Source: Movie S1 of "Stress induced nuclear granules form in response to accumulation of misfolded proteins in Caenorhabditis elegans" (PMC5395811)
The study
The authors expose the nematode C. elegans to environmental stresses such as high salt, hydrogen peroxide or starvation, and examine how the ubiquitin-proteasome system responds in the germline, embryos and other tissues.

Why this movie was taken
It is the unstressed control for live imaging of embryos; the matching movie shows embryos soaked in 500 mM NaCl. The embryo was soaked in M9 buffer (86 mM NaCl) for 60 min before filming. It expresses GFP fused to ubiquitin (GFP::Ub, green) and mCherry fused to histone H2B (mCh::H2B, red, marks chromatin). Single panel with both channels merged, one embryo in view, laser scanning confocal with a 63x oil objective, at room temperature. The methods give 30 frames at 0.5 min intervals (15 min) for such series; this file has 20 frames, so which part of the series it covers is unsure. No clock or scale bar is visible in the frames supplied.

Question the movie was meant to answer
What do the cells and nuclei of an embryo kept in control buffer do over the filming period, and how are the two markers distributed?

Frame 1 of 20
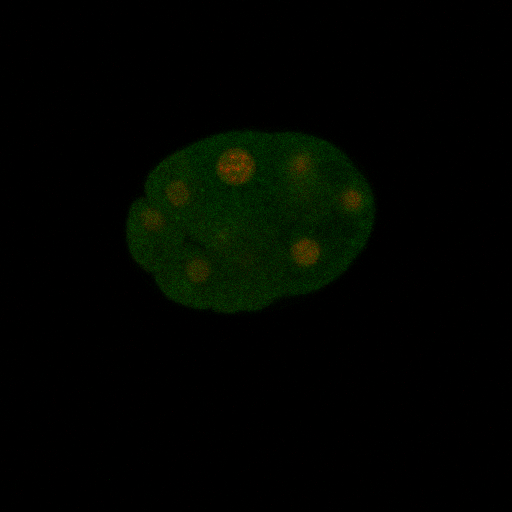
This is an early C. elegans embryo, still made of few, large blastomeres that divide without growing. In such embryos, cell cycles largely alternate DNA replication with mitosis, with sister lineages running at different rates, and depend mostly on maternally supplied proteins. Ubiquitin is part of that supply: enzymes attach it to proteins, marking many for the proteasome, including the cyclins and securin whose destruction drives mitotic exit, while single ubiquitins on histones help regulate chromatin. GFP::Ub reports both free and conjugated ubiquitin, so its location alone does not measure degradation. mCh::H2B shows chromatin state. This M9-soaked embryo sets the baseline for asking whether high salt stops the cycle or redistributes ubiquitin.

The embryo appears to be cycling asynchronously. About seven nuclei lie in or near this optical section, with a few fainter ones out of focus. The largest already has mCh::H2B gathered into clumps and short threads within a still-round nucleus, as expected of prophase, so it is probably the next to divide. The others hold smoother chromatin, consistent with interphase. The small nuclei near the notched end lie in cytoplasm with several times more mCh::H2B than the prophase cell's. Free histone equalises between nucleus and cytoplasm when the envelope opens (PMC10355831), so these cells have probably just divided. GFP::Ub fills the cytoplasm diffusely and also occupies the nuclei, without conspicuous large foci. A single frame cannot yet show that the cycle is advancing.

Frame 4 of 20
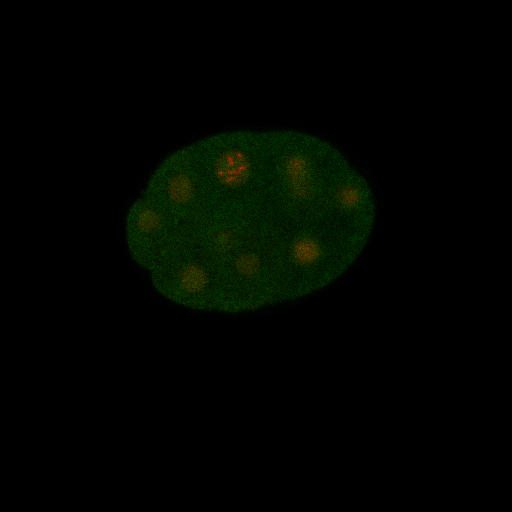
The largest nucleus is completing prophase and its envelope is becoming permeable, so the cell cycle is advancing in this control embryo. Over about 1.5 min at the stated interval, its mCh::H2B clumps resolve into a few thick, separate rods. Condensin-driven compaction under rising mitotic CDK activity probably gathers the diffuse chromatin into chromosomes that can be moved without tangling. In the last half-minute the H2B haze between the rods drops by nearly a third while the surrounding cytoplasm gains H2B. Compaction cannot fill the cytoplasm, so free histone is escaping; in C. elegans zygotes this equalisation marks loss of the permeability barrier (PMC10355831). GFP::Ub still outlines a round nucleus, about 40% above cytoplasm, down from about 50%, so ubiquitin is leaving more slowly.

The other in-focus nuclei keep smooth chromatin, supporting asynchronous cycles. The notched-end nucleus nearest the embryo's lower edge widens and gains GFP::Ub while its cytoplasm loses a little H2B, as expected of a young nucleus importing protein. A dim nucleus beside it also becomes clearer, partly by coming into focus. A second lobe beside the blurred nucleus lies in H2B-richer cytoplasm, so it probably belongs to a separate, younger cell.

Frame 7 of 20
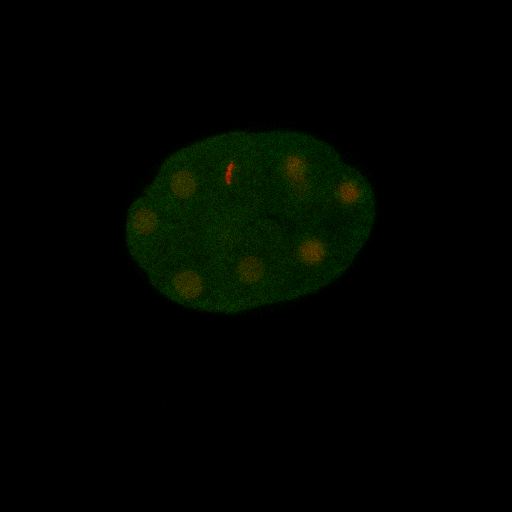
The dividing cell has passed from prophase to metaphase. Its nuclear barrier has opened: within half a minute of the last note, mCh::H2B between the rods is down to about a quarter of its prophase level and H2B fills the cell's formerly dark cytoplasm. GFP::Ub leaves more slowly. Its excess over cytoplasm fades in steps, from about 40% to 30%, 20% and now about 13%, as a soft cloud around the chromosomes. C. elegans mitosis is semi-open, with envelope remnants surrounding the spindle until anaphase (PMC10355831), so these remnants or slowly diffusing conjugates could be holding ubiquitin there.

Over the next minute the rods draw together into a ragged band, then a compact plate seen edge-on. Spindle microtubules, unlabelled here, are probably capturing the chromosomes along their length, since C. elegans chromosomes are holocentric. The plate lies across the embryo's long axis, so the spindle probably runs roughly along it. The GFP::Ub cloud is broader than the plate, so it gives no clear sign of ubiquitin on the chromosomes. In human cells, H2B loses its ubiquitin at mitosis (PMC7958346). No anaphase is visible yet.

Several young nuclei at the notched end widen and brighten in H2B as their cytoplasm dims, consistent with continued import.

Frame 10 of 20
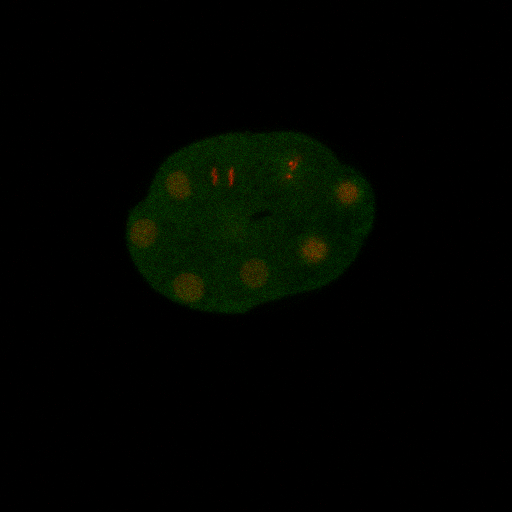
The first cell has entered anaphase, so this control embryo completes the step that depends on ubiquitin-driven destruction. Its metaphase plate tightens and holds for about a minute, then splits within one frame interval into two parallel mCh::H2B plates. In other work, APC/C ubiquitinates securin and cyclin B, freeing separase to cut cohesin; that is probably the trigger here. The sisters part along the embryo's long axis, confirming the predicted spindle direction, and stay flat and straight, as expected when holocentric chromosomes are pulled along their length. The lingering GFP::Ub cloud is gone about a minute before the split, and GFP::Ub shows no further change at anaphase onset, probably because the APC/C substrates are a tiny share of total ubiquitin.

A second cell, toward the unnotched end, is entering mitosis. Its blurred nucleus shows one condensed patch, then separate clumps. Its cytoplasm gains mCh::H2B as these appear, showing that its envelope is opening, yet GFP::Ub stays more than a third above cytoplasm, repeating the slow exit seen in the first cell.

A slit poor in both markers becomes clearer between central cells, possibly an intercellular space opening. The nucleus at the notched end begins to drift around the embryo's margin before the first cell's anaphase.

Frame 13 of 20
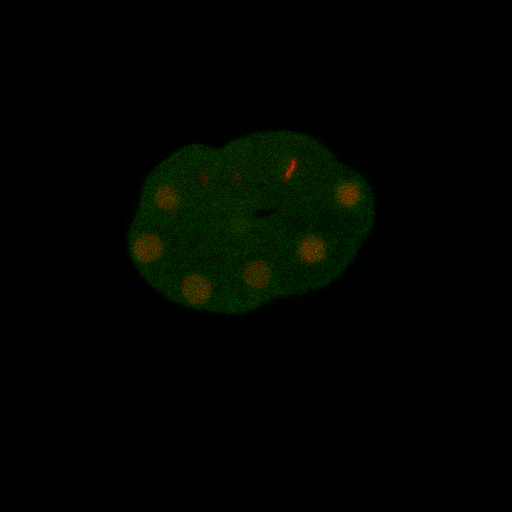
The first cell is finishing anaphase and has begun cytokinesis. Its sister chromatin masses move apart fastest in the first half-minute, then slow, as expected when the spindle nears full elongation. A notch then deepens in the embryo's outline midway between them, so the cleavage furrow is probably ingressing where the spindle midzone and asters position RhoA-driven actomyosin. The mCh::H2B masses shrink and dim within a minute, too abruptly for decondensation alone, so they are probably leaving the focal plane. Neither has a visible GFP::Ub-filled nucleus yet.

The second cell aligns its scattered chromosomes into a band and then a straight metaphase plate within about 1.5 min, similar to the first cell's timing. A GFP::Ub cloud lingers around them, fading from about 37% to 18% above cytoplasm, so slow ubiquitin exit is shared by both cells. The cloud is wider than the plate, so binding to the chromosomes is not shown.

Nuclei beside the dividing cell shift around the embryo's end as the old notch there smooths out. The nearest one moves mainly now, so the lengthening cell is probably pushing it, but the end nucleus was already drifting during metaphase, so pushing explains only part. The other large nuclei remain in interphase, and the central slit persists, favouring a real gap.

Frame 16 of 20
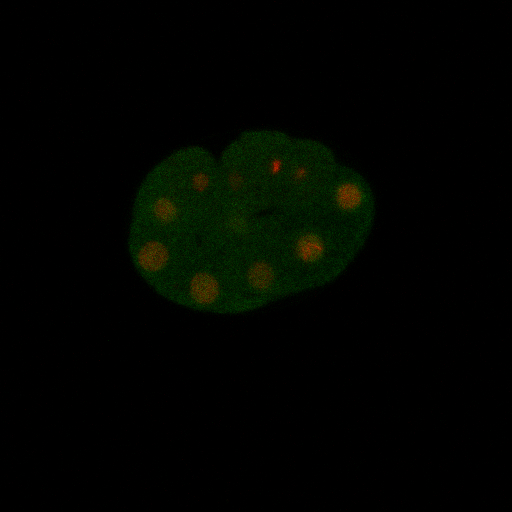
The first cell is rebuilding two interphase nuclei while the second goes through anaphase. In the first cell, both sister mCh::H2B masses brighten, confirming that their earlier dimming was mostly a focus effect, then widen and round into paler discs about 3 min after separation began. In the daughter nearer the notched end, GFP::Ub rises from no excess to about 10% above the surrounding cytoplasm, so nuclear import has probably restarted behind a new envelope as chromatin decondenses. Its sister shows no such rise yet. The furrow between the sisters deepens, but its closure is not visible.

The second cell's plate splits within one frame interval. Its sisters part quickly over the next half-minute, then slow, as in the first cell, while the GFP::Ub cloud around them fades. A shallow notch then appears midway between them, probably marking the start of cytokinesis.

A third nucleus, toward the unnotched end on the side opposite the dividing cells, condenses its H2B into threads over the last minute while its round GFP::Ub signal persists and its cytoplasm gains no H2B: prophase before envelope breakdown. Nuclei around the notched end keep shifting, consistent with continued pushing by the dividing cell.

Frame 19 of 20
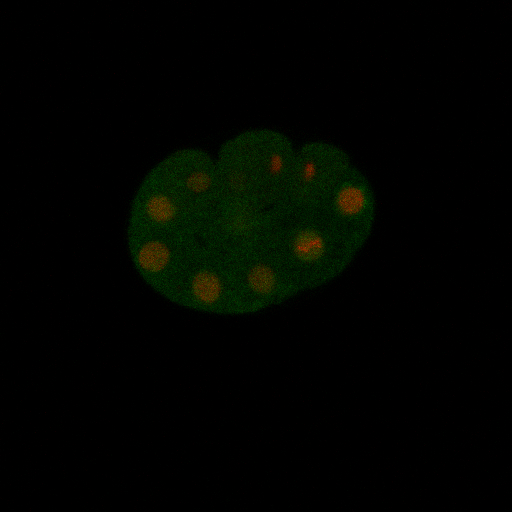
The second cell is cleaving while its chromosomes leave mitosis. Its sister mCh::H2B masses drift further apart, and the notch between them deepens steadily over about 1.5 min into a cleft approaching the first cell's in depth. This strengthens the reading of a furrow driven by actomyosin contraction, though complete closure is not visible. The masses remain bar-like but begin to broaden, with no clear GFP::Ub-filled nucleus yet.

The first cell's daughter nearer the notched end broadens and its H2B pales while GFP::Ub rises to about 20% above cytoplasm, strengthening the reading of decondensation and renewed import. Its sister fades, probably by leaving focus.

The third nucleus gathers its threads into thicker rods over about 1.5 min. Its round GFP::Ub signal persists, and its cytoplasm still gains no H2B, so the envelope is probably closed and the band-like chromosome arrangement is not yet metaphase.

The nucleus at the unnotched end holds bright, smooth H2B that has stopped rising, within cytoplasm now almost free of H2B, as around the first cell's nucleus in prophase. It may be late in interphase, but no threads show. The other large nuclei remain in interphase. The central slit narrows as a smaller one persists near the notched end, so gaps between cells may open and close, or shift with focus.

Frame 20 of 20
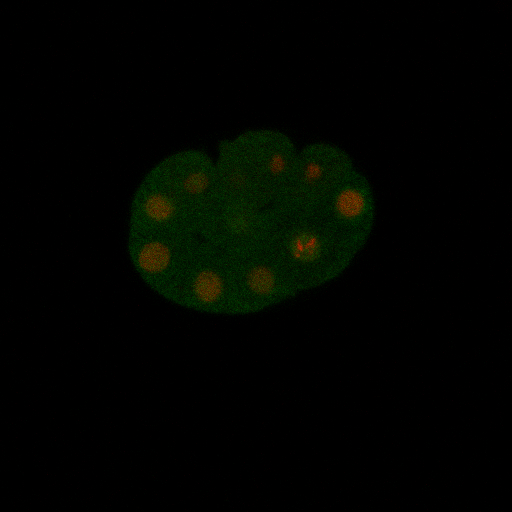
The second cell's daughters are starting to leave the mitotic chromatin state. Their mCh::H2B bars continue to widen, rounding into paler masses by this frame, while the cleft between the cells persists. Chromatin is probably decondensing as envelopes re-form, the same sequence the first cell followed. Neither mass yet has a distinct GFP::Ub-filled nucleus, so resumed import is unproven; in the first cell's clearest daughter, GFP::Ub is now about a quarter above cytoplasm.

The third nucleus is beginning envelope breakdown. Its rods rearrange from a band into separate, angled chromosomes, supporting the view that the band was not a metaphase plate. In the same half-minute the H2B haze between them drops by nearly a third and the surrounding cytoplasm gains H2B, matching the first cell's leak at the end of prophase. Its round GFP::Ub signal persists with only a slight drop, so again histone escapes before ubiquitin.

The nucleus at the unnotched end still shows no threads. Across the movie, this control embryo keeps cycling asynchronously, with GFP::Ub diffuse in cytoplasm, concentrated in interphase nuclei, lingering around chromosomes after envelope opening, and without conspicuous large nuclear foci.

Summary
This early *C. elegans* embryo divides its large blastomeres asynchronously, each cell following the same sequence: chromatin condenses, the nuclear envelope opens, and chromosomes align, separate and decondense. Times assume 0.5 min per frame from frame 1. The first cell starts in prophase, begins leaking free mCh::H2B into its cytoplasm at 1.5 min and forms a metaphase plate by 3 min. Its sisters have separated by 4.5 min, a furrow shows by 6 min, and its nuclei are re-forming by 7.5 min. The second cell leaks H2B from about 4 to 4.5 min, reaches metaphase at 6 min and anaphase at 6.5 min, and has a deep cleft and rounding chromatin by 9.5 min. A third cell shows prophase threads by 7.5 min and starts leaking H2B at 9.5 min. Several other nuclei stay in interphase, and the young ones grow and take up H2B as their cytoplasm loses it.

In other work, ubiquitin-driven destruction of securin and cyclin B triggers anaphase and mitotic exit. That probably happens here, but diffuse GFP::Ub cannot show it, because it reports free and conjugated ubiquitin together.

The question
The movie answers the question partly. The cell cycle clearly continues in M9: frames 1 to 16 carry one cell from prophase to re-forming nuclei, frames 9 to 20 carry a second from mitotic entry to early mitotic exit, and frames 15 to 20 take a third from prophase to early envelope opening. mCh::H2B marks smooth chromatin in interphase nuclei and compact chromosomes in mitosis, with a soluble pool that enters the cytoplasm when the envelope opens. GFP::Ub is diffuse in the cytoplasm and concentrated in interphase and prophase nuclei. After the envelope opens it lingers for one to two minutes as a broad cloud around the chromosomes, and it returns to a daughter nucleus from frame 16. It forms no conspicuous large nuclear foci. Complete cytokinesis is not shown, and small foci or weak binding to chromosomes could be missed in a single plane of one embryo. Chromatin in the matching salt movie rearranges far less, but its embryos are much older, so the two are not matched in stage.

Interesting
1. GFP::Ub leaves the opening nucleus more slowly than free H2B. In the first cell, H2B between the rods falls to a quarter within a minute (frames 3 to 5), while GFP::Ub loses under half its excess over cytoplasm and needs until frame 8 to equalise; the second cell also keeps a cloud to anaphase onset. Large conjugates, or retention by the envelope remnants known to surround the *C. elegans* spindle (PMC10355831), could explain this. I am fairly sure of the delay, not of its cause. Photobleaching recovery of GFP::Ub, compared with conjugation-defective ubiquitin and free GFP, would separate them.

2. The cytoplasmic H2B level differs between neighbouring cells and tracks their cycle: low before division, high after envelope opening, then falling as young nuclei fill. It may therefore show roughly how long ago a cell divided. Confidence is moderate, because focus also changes. Full z-stacks with lineage tracing and a replication marker such as GFP::PCNA would test it.

3. Nuclei at the notched end shift around the embryo's margin as the first cell divides (frames 7 to 16). Division may push neighbours into new contacts, which can matter for signalling. The shift is clear, but the end nucleus starts moving before anaphase, so elongation cannot be the whole cause. Membrane-labelled 3D imaging, with laser disruption of that cell's spindle, would test it.

